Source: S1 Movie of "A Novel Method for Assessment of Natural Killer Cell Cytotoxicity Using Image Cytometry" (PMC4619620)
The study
The authors compare two ways of measuring how well human natural killer (NK) cells kill tumour cells loaded with the dye calcein: reading dye in the supernatant (calcein release assay) and counting fluorescent target cells by image cytometry.

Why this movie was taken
To watch calcein-loaded targets directly during co-culture with NK cells. The targets are CHP134 human neuroblastoma cells, stained with Calcein AM (green; the dye is held inside intact live cells) and allowed to adhere in a four-chambered dish. NK cells expanded from human blood were then added at 10 NK cells per target; no label is described for them. Single panel, bright-field (grey) and green fluorescence overlaid, cropped from a larger field, on a Nikon BioStation. The caption gives a duration of 4 h and the methods an image every 4-6 min; the file has 30 frames, so the exact frame interval is unsure. No clock or scale bar is described.

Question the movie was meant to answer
What happens to the target cells and to their calcein signal over time in the presence of NK cells?

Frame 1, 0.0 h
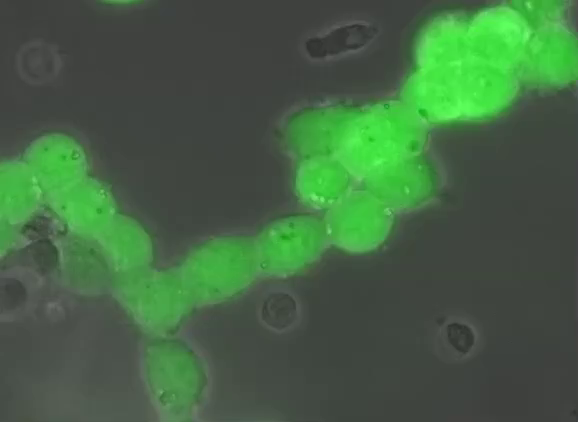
CHP134 neuroblastoma cells are the prey here, and expanded human NK cells, added in tenfold excess, are the hunters. Inside a living target, esterases cleave calcein AM into a charged fluorescent dye that an intact membrane retains, so the signal reports both esterase activity at loading and membrane integrity since. From other work, an NK cell that engages a target weighs activating against inhibitory signals, then releases perforin and granzymes into the contact; perforin opens the membrane and granzymes drive apoptosis. The movie can show whether targets lose calcein abruptly or gradually as NK cells reach them; it carries no separate death marker, so only cell shape can say whether dye loss matches death.

At the start nearly all targets are intact: they adhere to one another in chains and clumps, with smooth outlines and calcein filling cytoplasm and nucleus. The piled-up clump is brightest, probably because thicker or overlapping cells add signal, so brightness between cells is not a viability scale. One target beside a group of unlabelled cells is much dimmer; it may already be leaking, or have loaded poorly. The small calcein-free cells are probably NK cells, one elongated as if crawling and others rounded, though dead unlabelled targets could look similar. Few touch targets yet, and no killing can be judged from one frame.

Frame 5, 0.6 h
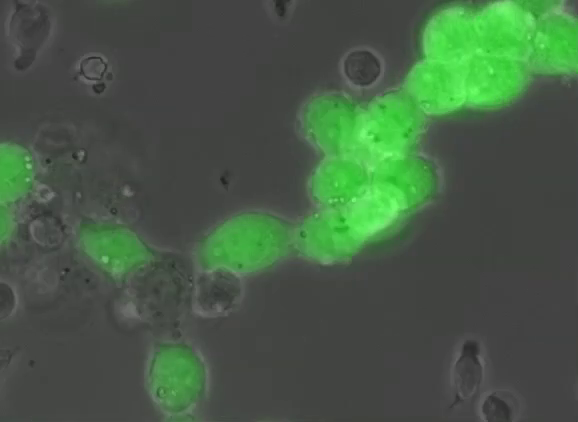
The NK cells are probably now killing along the left arm of the chain, where four targets lose their calcein while their neighbours keep theirs. The dim target empties first, so early leakage now looks likelier than poor loading. The second cell of the chain follows, then the rounded cell above it and the branch-point cell both empty late in the interval. Apart from the already dim cell, each loses over 90% of its signal between consecutive images, so the membrane fails abruptly, cell by cell. The remains stay as pale, granular ghosts; this fits lytic, perforin-type damage, though the movie cannot separate that from late apoptosis. A pale, lobed body lies against the branch-point cell one image before that cell empties. It could be a bleb or an NK cell caught slightly out of focus.

Unlabelled cells crowd the dying region, and one now abuts a bright survivor beside the branch point. Free unlabelled cells alternate between rounded and elongated, tailed shapes, supporting their identity as crawling NK cells. The large clump remains intact, probably because few have reached it.

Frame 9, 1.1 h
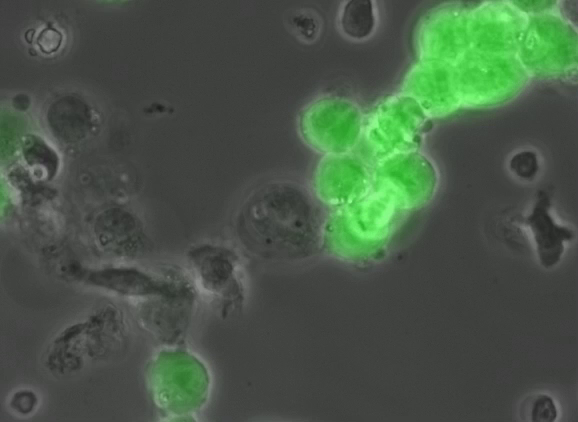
The NK attack moves along the chain to the clump's edge, and the link between contact and killing strengthens. The target touched by an unlabelled cell at the last note loses nearly all its calcein by the next image, and the survivor left of the branch point follows one image later. The bridge cell remains as a rounded, pale ghost with visible internal structure, so its membrane has become permeable without the cell fragmenting; perforin damage is the likely cause. The probable NK cell then stays among the ghosts, where another stretches into a long crawling shape.

At the left edge, a target with a dark cell pressed against it dims only partly in the last image, perhaps caught mid-leak.

The clump still holds its dye, but its cells round up and separate. One becomes lumpy, with small dark bodies at its side, which could be early apoptotic blebbing or an overlying NK cell. Shape change may thus precede dye loss here, something calcein alone would miss.

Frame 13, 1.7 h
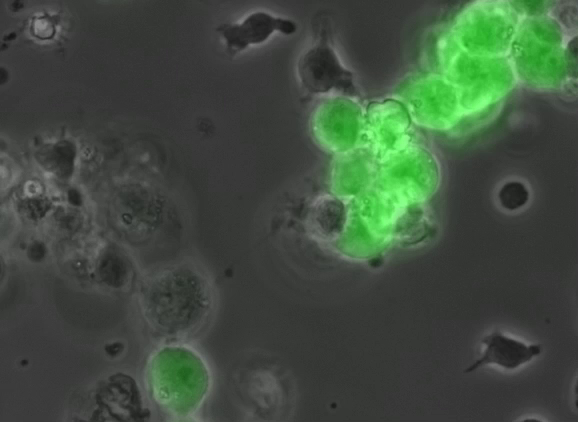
The NK attack now reaches the clump itself, though contact there has not yet emptied a target. A probable NK cell that had been among the ghosts appears to crawl across the bridge cell's remains, whose faint outline here is probably a matter of focus, and by the end two unlabelled cells lie against the clump's lower end. Another has extended toward its upper rounded target. At the left edge, the partly dim target fades to a trace, completing the leak suspected earlier, while its lower neighbour slips out of view still filled.

Inside the clump, the lumpy cell pushes out larger, smooth-edged blebs while holding its dye. Blebs form when actomyosin contraction drives membrane off the cortex, and need no rupture. Early apoptosis is the likeliest cause, but NK cells can also trigger a granzyme-driven necroptosis with large blebs (PMC8323222). Its lower-left neighbour instead dims gradually over several images, suggesting a slow leak, although cell thinning or focus could contribute. Not all losses are therefore abrupt.

The lower target, below the branch-point ghost and joined to another filled cell at the edge of view, stays bright even after an unlabelled cell passes beside it, so brief proximity is not enough to kill.

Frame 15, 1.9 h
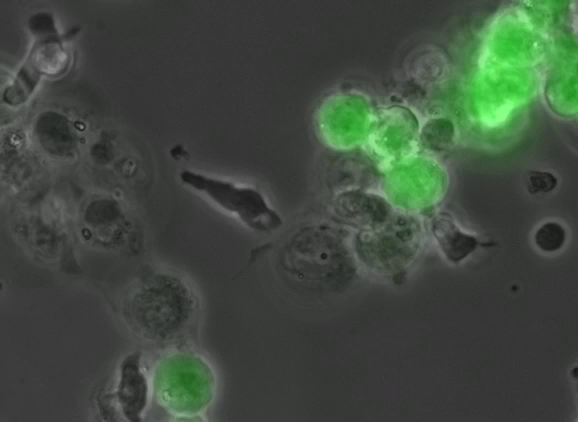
The NK cells now break into the clump: its lowest target, against which two unlabelled cells had been lying, loses nearly all its calcein by the next image. The filled cell that overlapped it can no longer be made out either, so two targets may have emptied together. The lowest one persists as a rounded, granular ghost with a trace of dye. Sustained contact followed by sudden emptying fits perforin opening the membrane, though delivery itself is not visible.

The gradually dimming neighbour fades further, then empties. Its complete loss makes a real leak likelier than thinning or focus, perhaps limited membrane damage partly offset by repair before final failure.

The blebbing cell keeps its dye at first, then drops to roughly 70% of its earlier signal in the last image, most clearly in its large, pale bleb. This supports blebbing before permeabilization, as in apoptosis, but the cell is not yet empty.

The upper clump pulls away from these survivors, probably as rounding and death weaken adhesions, and a rounded unlabelled cell sits in the gap. The lower target rounds up yet stays bright despite an unlabelled cell alongside.

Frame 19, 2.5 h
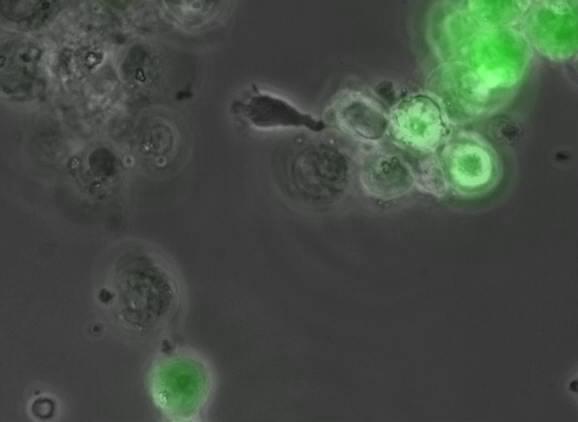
The NK attack empties another clump target, and this time the likely attacker is visible. A long unlabelled cell crawls past the ghosts, extends its tip to the left-hand rounded target while that cell is still full, and by the next image the target is a pale shell with the tip still against it. Contact followed by loss within one interval again fits perforin-type membrane failure, although another small unlabelled cell lay alongside.

The blebbing cell leaks slowly rather than bursting: it ends with roughly two-thirds of the signal it had at 1.7 h, with a dip on the way that focus or its large pale bleb could explain. A partly sealed membrane, as in slowly progressing apoptosis, would behave this way. It then looks more compact, with a bright rim that is partly refracted light. Its right-hand neighbour, touched by unlabelled cells, also ends smaller and ring-like but filled; shrinkage is possible, though focus contributes. A dim bulge also swells from the upper clump, perhaps a large bleb or a cell rolling into view.

The lower target remains bright after its NK neighbour leaves, so even longer proximity does not guarantee prompt killing.

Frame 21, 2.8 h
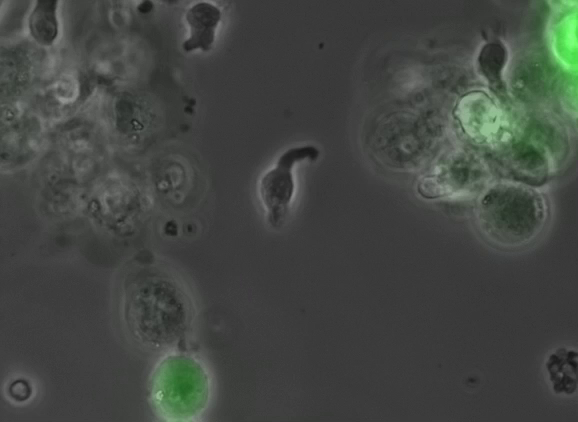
The NK attack removes another clump survivor: the right-hand, ring-like target loses nearly all its calcein between consecutive images, again an abrupt membrane failure. Unlabelled cells had been touching it. Its compact look just before emptying may have been a prelude to lysis. One of the pale shells left in that group is later broad, round and faintly stained, as a cell would look if water entered through a leaky membrane, though it cannot be traced with certainty. A neighbouring remnant carries a clear bleb.

The blebbing cell keeps leaking, down to about a third of its 1.7 h signal, although less stray light from emptied neighbours adds to the fall and a refractile rim makes it look fuller. An unlabelled cell now points its narrow end into the junction between it and the upper clump. A smooth, dim but filled target comes to lie on its right, probably from that clump. Other targets there look dimmer, but the clump is also shifting out of view and focus, so killing there is unproven.

The likely attacker from the last note seems to let go of the ghosts and is crawling free, which would permit serial killing if it is the same cell. The lower target stays full.

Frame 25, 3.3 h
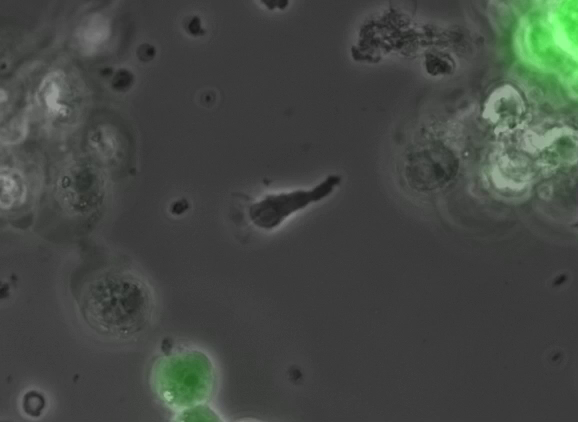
The damage in the clump continues as slow leakage. The blebbing cell rounds up, then becomes smaller and lumpy while its calcein falls to a dim core with under a fifth of its 1.7 h signal. This fits apoptosis progressing to secondary membrane failure, although its pale rim is mostly refracted bright-field light rather than dye. The filled target that had settled on its right, after the earlier right-hand neighbour emptied, is smooth until about 3.0 h, then turns irregular and patchy. It seems to lose some dye without the clean emptying seen in lytic deaths, but glow from the upper clump and the edge of view make the amount uncertain. No attacker is clearly attached to either, so earlier hits or hidden contact could be responsible.

The upper clump is still strongly filled as more of it enters view, which weakens the suspicion that it was broadly dying.

The free NK-like cell reshapes repeatedly but makes little net progress, ending with a thin spread front toward the chain's ghosts and a narrow tail behind, as in searching. The lower target stays full even as the adjoining ghost pulls away.

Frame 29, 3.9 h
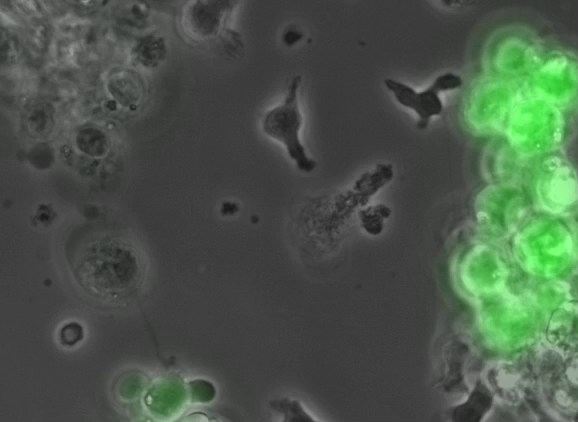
The lower target, which had stayed full and smooth beside passing NK-like cells, now shows damage of its own. Its right shoulder bulges at about 3.6 h, several lobes follow, and by the end large rounded lobes flank the body while it still holds calcein. Both lobes contain calcein at about half the body's signal, so they are parts of the target, unlike the dye-free NK cells. Blebbing before dye loss fits early apoptosis, perhaps a delayed effect of earlier contact.

The clump's formerly blebbing cell and its patchy neighbour fade into pale, granular remains, completing their slow leak. In the last interval the strongly filled upper clump swings into view by about three cell diameters, pushing or carrying the pale remains ahead of it, while the lower target moves far less. The cells therefore travel as one loosely attached mass, still joined to one another but weakly held to the dish. A thin strand still tethers the displaced ghost to the lower target.

More NK-like cells are crawling nearby, one branched beside the filled clump; killing is thus extensive but incomplete.

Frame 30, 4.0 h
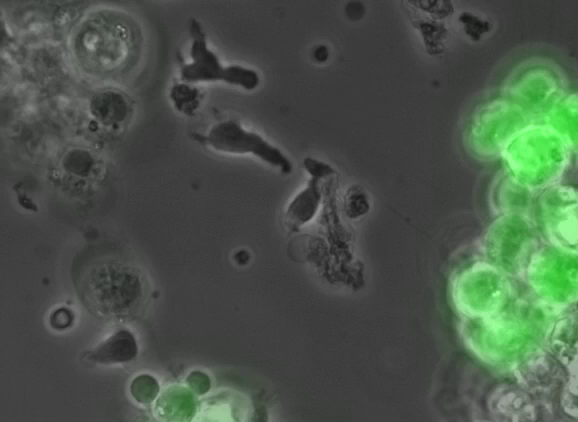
The lower target is still in its membrane-deforming phase: two smooth, round lobes now sit on its shoulders while its body keeps calcein. The lobes carry about half the body's signal, as thinner blebs filled from the same cytoplasm would. A broad, pale, calcein-containing body beside them probably belongs to the filled neighbour at the edge of view, either the cell itself or a bleb from it, so two adjoining targets may be deforming. A tapered NK-like cell has arrived between this target and the neighbouring ghost, too late to have started the blebbing.

The branched NK-like cell is no longer beside the filled clump, which shows no obvious loss of dye. Another NK-like cell presses against dark granular debris whose origin is unclear, so NK cells also contact material that holds no dye.

By the end, some targets have emptied abruptly and others slowly, while some still hold dye. Counting calcein-positive cells now could miss targets already committed to death. Without an NK-free control, spontaneous leakage cannot be excluded.

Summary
NK cells kill by gripping a target and releasing perforin and granzymes, known from other work; here calcein retention reports target membrane integrity. At 0.0 h nearly all neuroblastoma cells were filled and adherent. By 0.6 h, four targets near unlabelled, probably NK, cells had emptied, three of them losing over 90% of their signal between consecutive images and leaving granular ghosts. By 1.1 h the chain up to the clump's edge was largely empty, and the clump's cells were rounding. Between 1.8 and 2.6 h, several clump targets emptied, often after visible contact. Others died differently: one blebbed by about 1.7 h while full, then dimmed gradually from about 1.9 h, to about a third by 2.8 h and under a fifth by 3.3 h, and was a pale remnant by 3.9 h. The lower target stayed smooth through passing contacts, blebbed from about 3.6 h, and still held calcein at 4.0 h. The upper clump remained filled while moving as one mass, probably because its cells had loosened from the dish. Killing was therefore uneven, following local contact and perhaps cell-to-cell differences in susceptibility.

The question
In the presence of NK cells, many targets round up, bleb or become ghosts and lose calcein, some between consecutive images and others over many. The movie answers this partly. The 0.0 and 1.1 h frames show the chain's loss; 2.5 h shows an empty shell touched by a likely attacker, beside still-filled targets; 3.3 h shows fading remains; 4.0 h shows a blebbing target whose body and lobes retain dye. Emptied bodies persist, so dye loss is not simply cell disappearance, though some cells leave view. The paper's companion movie shows the other extreme: a K562 target breaks into bodies that stay brightly filled to the end, so retained calcein need not mean life. Causation is unproven: NK cells are unlabelled, neither movie is an NK-free control, and focus, drift and overlapping cells make brightness a rough measure of dye.

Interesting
Dye loss has two tempos. Sudden emptying could reflect perforin lysis, and blebbing followed by slow fading could reflect apoptosis with late membrane failure. I am confident of the two patterns, less so of the mechanisms, since NK cells can also drive a necroptosis with large blebs and leakage (PMC8323222). Caspase and granzyme B reporters with propidium iodide, with and without caspase, RIP1 or ROCK inhibition, would test them.

Contact does not predict prompt loss. The lower target blebbed long after NK-like cells had passed, which could mean a delayed lethal hit, accumulated sublethal hits, as cytotoxic T cells can deliver (PMC8410835), or spontaneous death. I am unsure which. Labelled NK cells with a degranulation reporter, plus target-only controls, could distinguish them.

NK-like cells linger on ghosts around 1.1 h, and one touches dye-free debris at 4.0 h, while the upper clump stays filled. Activated NK cells elsewhere stay attached to targets for over an hour (PMC3945532). Dead material might occupy killers, or packing might shield targets. The early lingering is fairly clear, but its effect is a guess. Tracking NK dwell times with and without added debris, and comparing dispersed with clumped targets, would test both ideas.

